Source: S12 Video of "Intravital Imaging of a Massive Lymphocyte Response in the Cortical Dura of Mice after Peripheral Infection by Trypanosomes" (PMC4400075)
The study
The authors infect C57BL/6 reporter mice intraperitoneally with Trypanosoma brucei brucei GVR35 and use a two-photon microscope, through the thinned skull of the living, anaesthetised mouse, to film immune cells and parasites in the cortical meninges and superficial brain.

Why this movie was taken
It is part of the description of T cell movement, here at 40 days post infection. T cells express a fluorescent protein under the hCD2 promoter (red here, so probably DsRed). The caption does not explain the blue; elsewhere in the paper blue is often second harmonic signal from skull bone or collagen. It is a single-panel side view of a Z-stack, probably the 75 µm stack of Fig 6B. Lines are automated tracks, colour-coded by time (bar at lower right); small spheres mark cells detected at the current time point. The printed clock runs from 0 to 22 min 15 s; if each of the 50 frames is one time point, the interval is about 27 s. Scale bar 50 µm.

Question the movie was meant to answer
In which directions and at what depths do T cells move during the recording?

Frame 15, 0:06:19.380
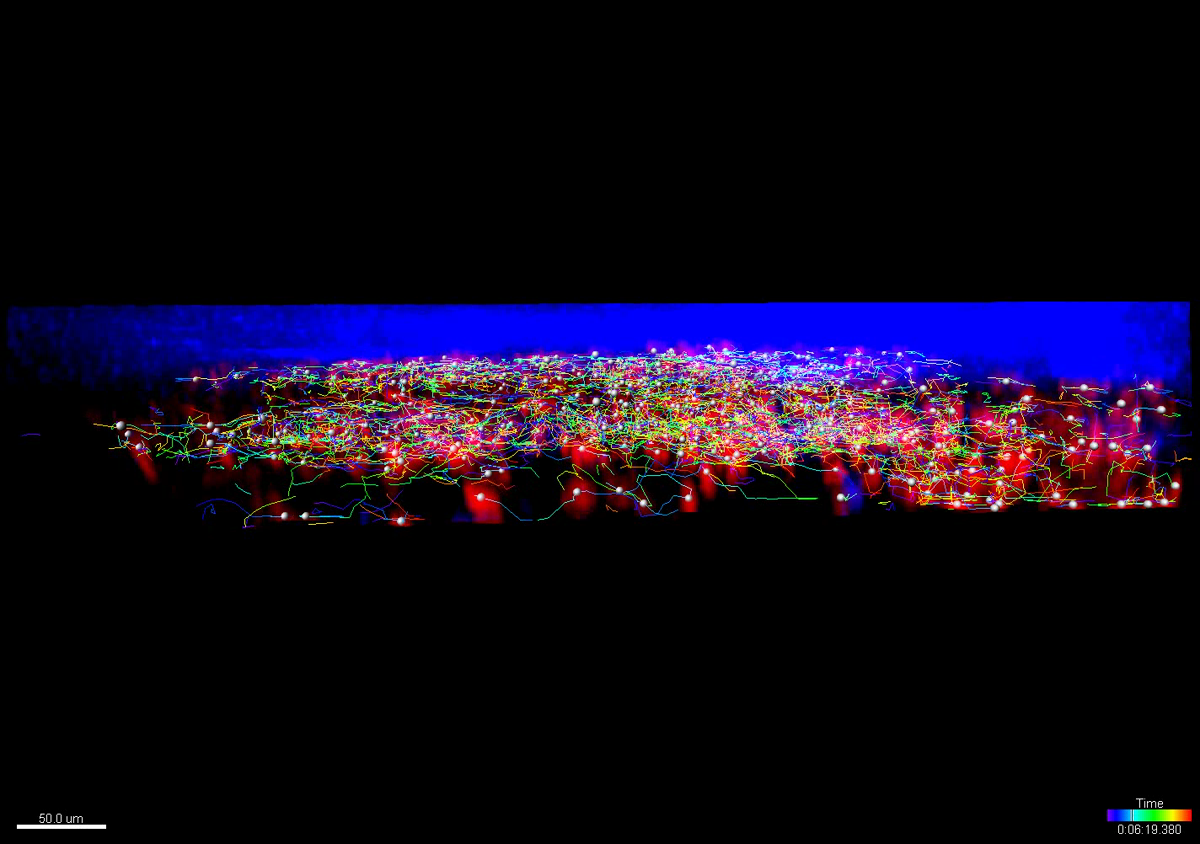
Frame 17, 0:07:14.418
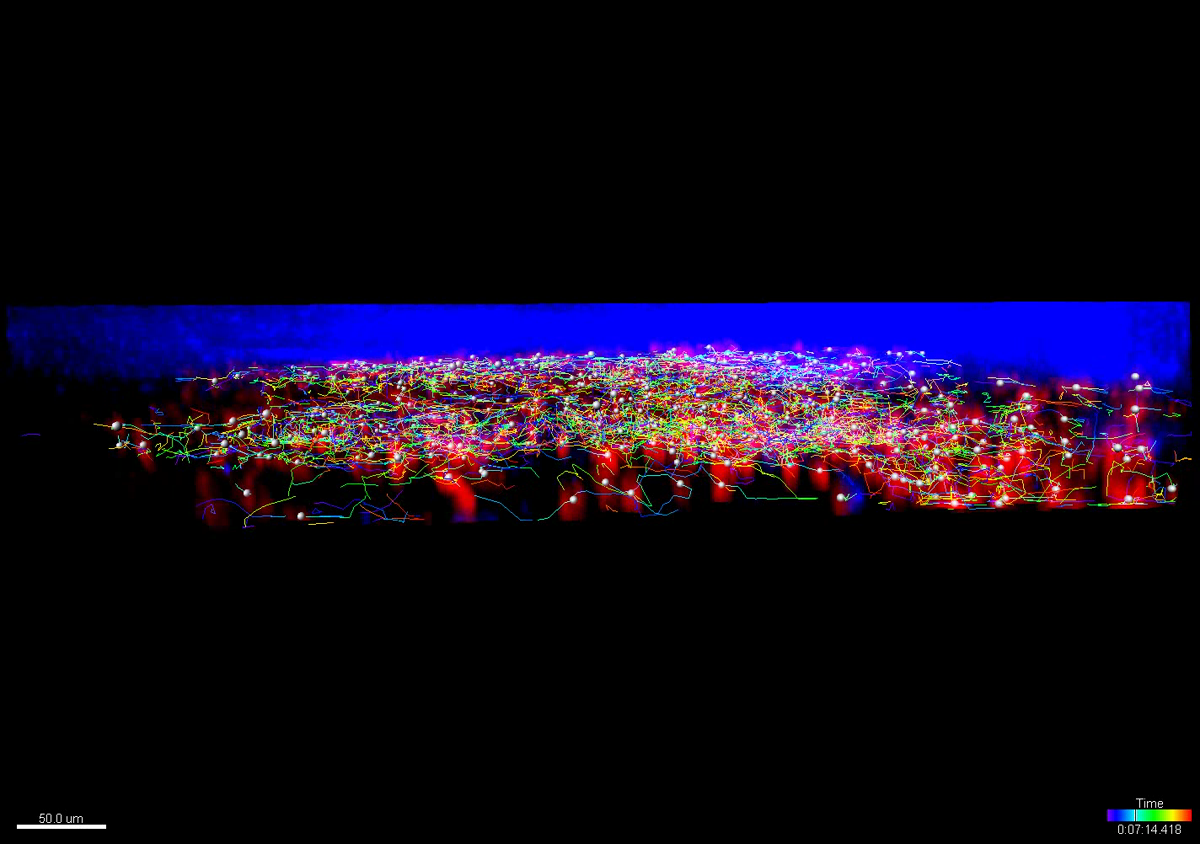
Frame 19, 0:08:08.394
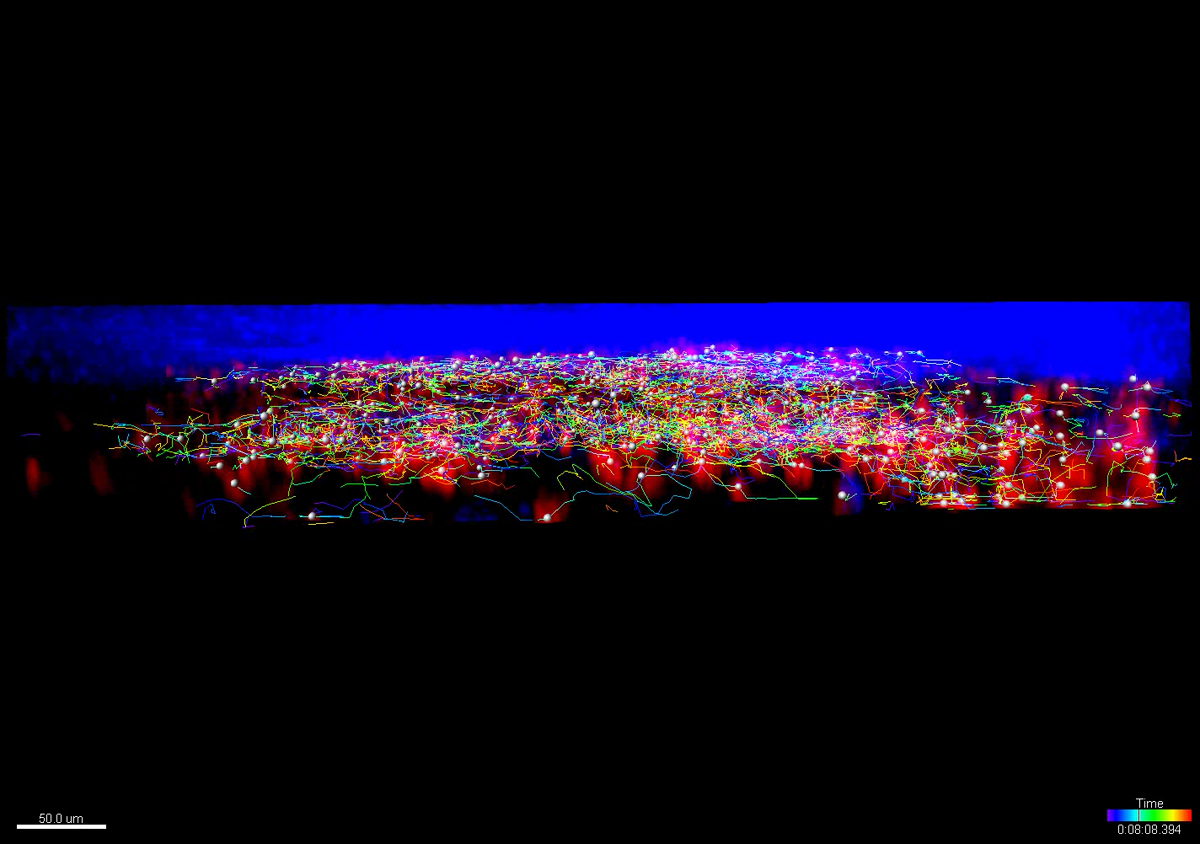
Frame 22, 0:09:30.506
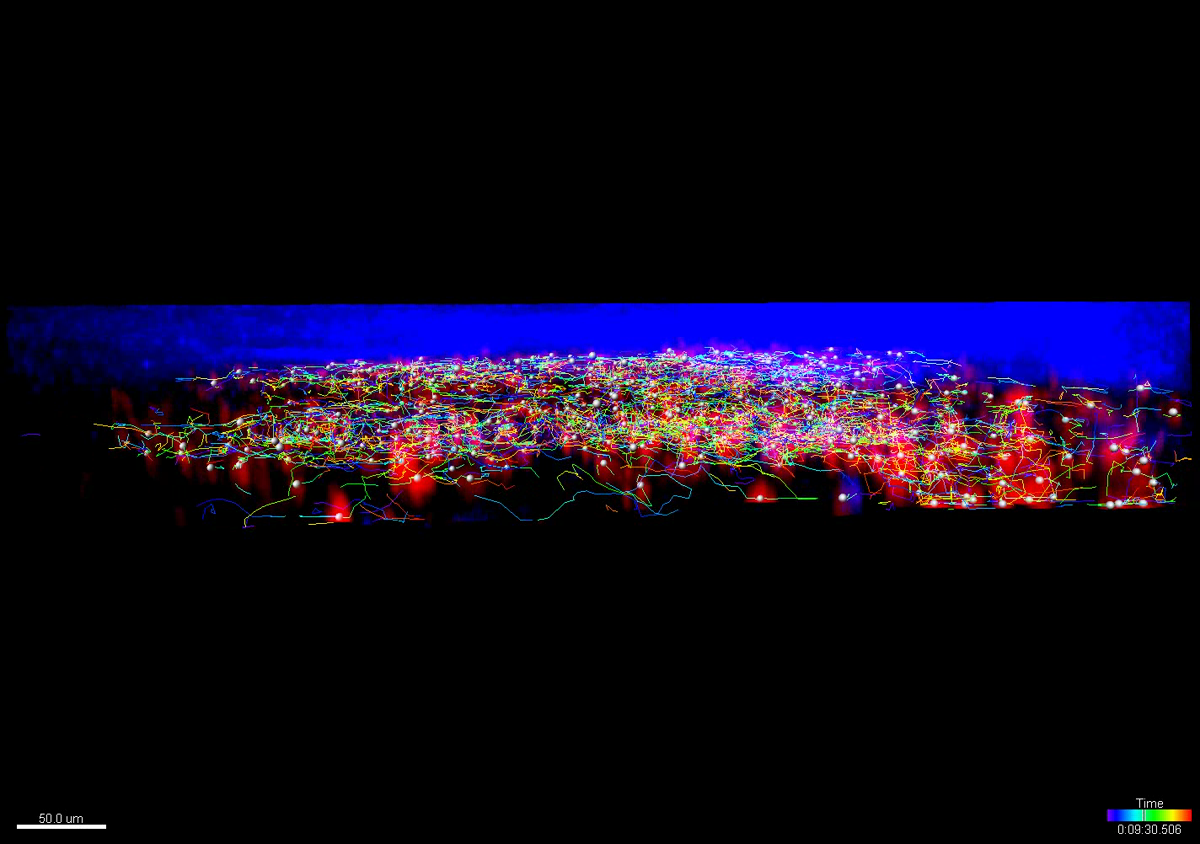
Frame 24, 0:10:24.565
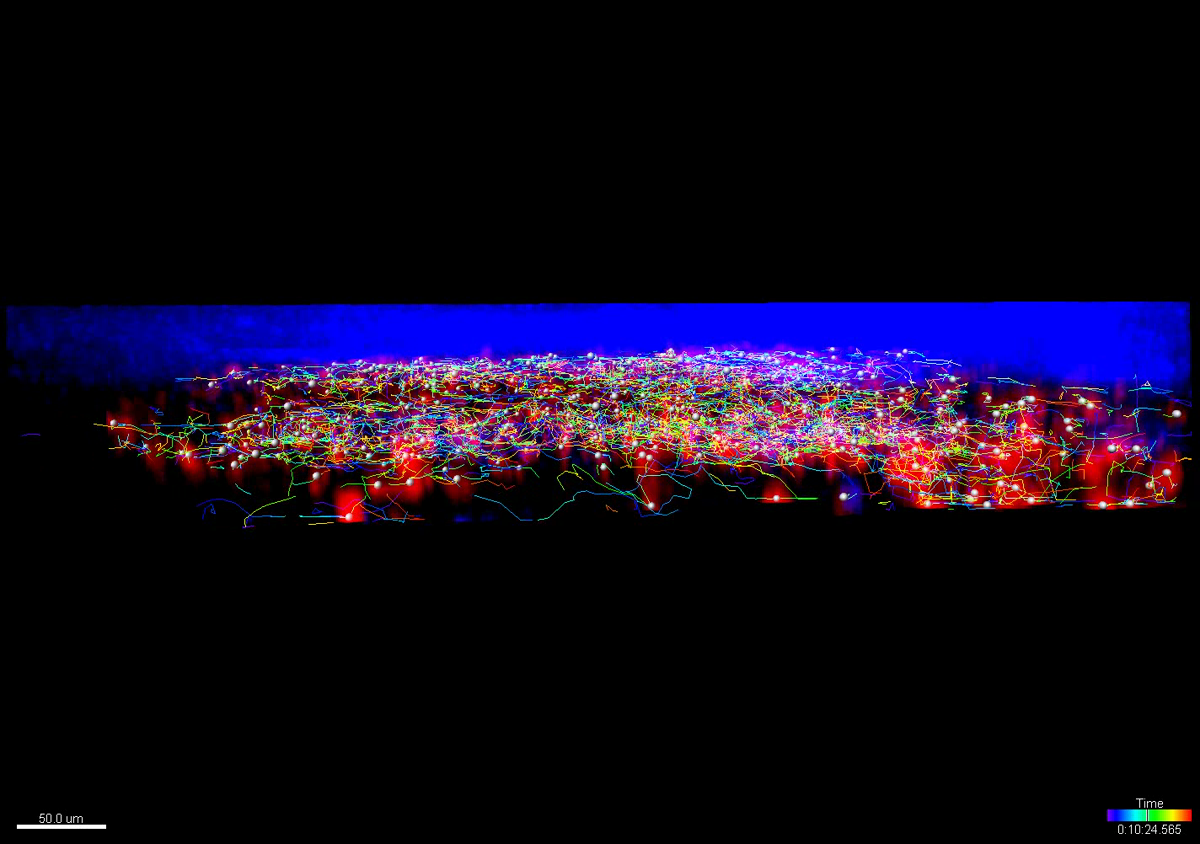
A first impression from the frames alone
One T cell appears arrested for about 14 minutes at a point where reporter-bright neighbours repeatedly gather. Seen: a marker stays at nearly the same place from about 6:19 to about 20:54. By eye it remains mostly within a few µm, and its drawn path is a compact knot, while neighbours travel 10-20 µm per interval. Reporter around it strengthens and fades more than once (around 11:47, 14:32 and 19:05-20:27), as if other T cells come and go. The notes treat stationary cells only as drift controls. Established: T cells slow or stop on antigen-bearing cells, and another movie of this study shows a T cell staying with a dendritic cell for 20 min. Inference: this may be a long antigen-dependent stop, or adhesion to a vessel or collagen structure, forming a local hub. Arrest in this crowd differs from the short pauses of most followed cells. The marker could pass between overlapping cells, and movement along the hidden axis cannot be seen.

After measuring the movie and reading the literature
Long T cell stop, but no shown hub
One spot in the inflamed brain lining holds slow T cell markers for about 14 minutes, but two markers overlap there in the side view, the brightening around it is of ordinary size, and the paper already describes long T cell stops.

What cannot be settled first: the movie is a side-view rendering, so how many cells were at the site, and how far apart, needs the raw 3D stack. It has no dendritic-cell or vessel channel, so the cause of any stop is untested.

T cells in inflamed tissue alternate between crawling and stopping, and a long stop can mean antigen recognition or adhesion. The first reader saw one cell stop for 14 minutes while reporter-bright neighbours repeatedly gathered.

The long dwell is real as a property of one place. A marker walks in at frames 9-14, markers stay on or beside the knot through frame 46, and one leaves at frames 47-48. Automatic detection finds a marker within 5 px in 24 of 33 frames; the right-side median is 1 and the 99th percentile 11. It is not unique: another site holds a marker for 25 consecutive frames.

That it is one cell is not shown. Two discs are clear in 5 of 33 frames and a partly hidden second disc in 4 more. Some markers cover the track knot and others lie under it. Two cells, or one cell detected twice, fit this. Marker size could not decide. One continuous track of the deeper marker also remains possible.

Gathering is not shown, though some evidence favours it. Brightening at frames 27-29 and 43-46 is real and locally timed: only 1 and 2 of 44 comparison patches were relatively brighter then. But its size is ordinary: 39 of 44 patches vary more, and 31 of 44 have at least as many peaks. The third named moment, 14:32, is a trough, and an earlier peak precedes the stop. Saturation makes the knot's variation look smaller than it was. A second marker this close occurs for only 6% of detections elsewhere, so the pairing may not be chance.

Distances need care. The printed bar makes the field about 665 um wide, Fig 6B about 360 um. Neighbours' median step was about 4 px, or 2.4 um even by the printed bar, though this estimate is biased low.

An uninfected movie shows a T cell marker stationary in 53 of 53 frames, so stopping alone does not signal antigen. The source paper counts stationary cells (Fig 6C), plots stop-go cells (Fig 8H), shows an 18-minute stop in a vessel (Fig 9), and reports at least 17 dendritic-cell contacts longer than 15 minutes. Arrest is also quantified in cerebral malaria.

So this is probably an ordinary long stop, partly blurred by projection. Only a possible pairing of two slow cells, at one site, is left as new.

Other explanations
Not mutually exclusive. 1) One cell truly arrested about 14 min, another marker overlapping: for, continuous entry and exit and knot colours spanning the dwell; against, partly hidden in frames 15-26, and the tracker could join cells; about 0.4. 2) One cell detected twice: for, discs only about 4-9 px apart; against, they differ in tint and line cover; about 0.2. 3) Relay of shorter stops joined by the tracker: for, positions jump between discs in frames 29-34; against, nothing decisive; about 0.25. 4) Antigen stop on a dendritic cell: for, paper reports such contacts; against, no such channel here, and S10 shows a stationary T cell without infection; untested, about 0.3 as cause. 5) Recruiting hub: for, locally timed brightening at frames 27-29 and 43-46 and a close second marker; against, variation ordinary, one named peak is a trough, one peak precedes the stop; about 0.08. 6) Drift or frozen frames: against, every frame pair differs and neighbours move; under 0.03.

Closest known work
Nearest: PMC4400075 (source, opened): same tissue, reporter and infection; long stops, stop-go movement and >15 min dendritic-cell contacts reported. Left as new: only the unproved pairing of two slow markers at one site at 40 dpi. PMC4643016 (opened passages): intravital two-photon in cerebral malaria; arrested meningeal and perivascular T cells, many stably bound to CX3CR1+ cells, arrest coefficient measured; differs in infection and visible partner. PMC5595162 (opened passages): methods paper on imaging mouse meninges, lists arrest coefficient and contact duration as standard measures. PMC6049032 (abstract opening from the search only): limits of automated leukocyte tracking.

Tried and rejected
Marker radius as a depth gauge: fits overlap. Grey area as size: confounded by tint and lines. First shading fit gave no output. First crops were aimed at black area. Line hue as a time stamp: contaminated by red and blue background, so only a loose range from the dark frame 50; frame 1 failed. Matching to Fig 6B: too dense. Unmasked red patches were replaced by the masked test, which kept the conclusion.

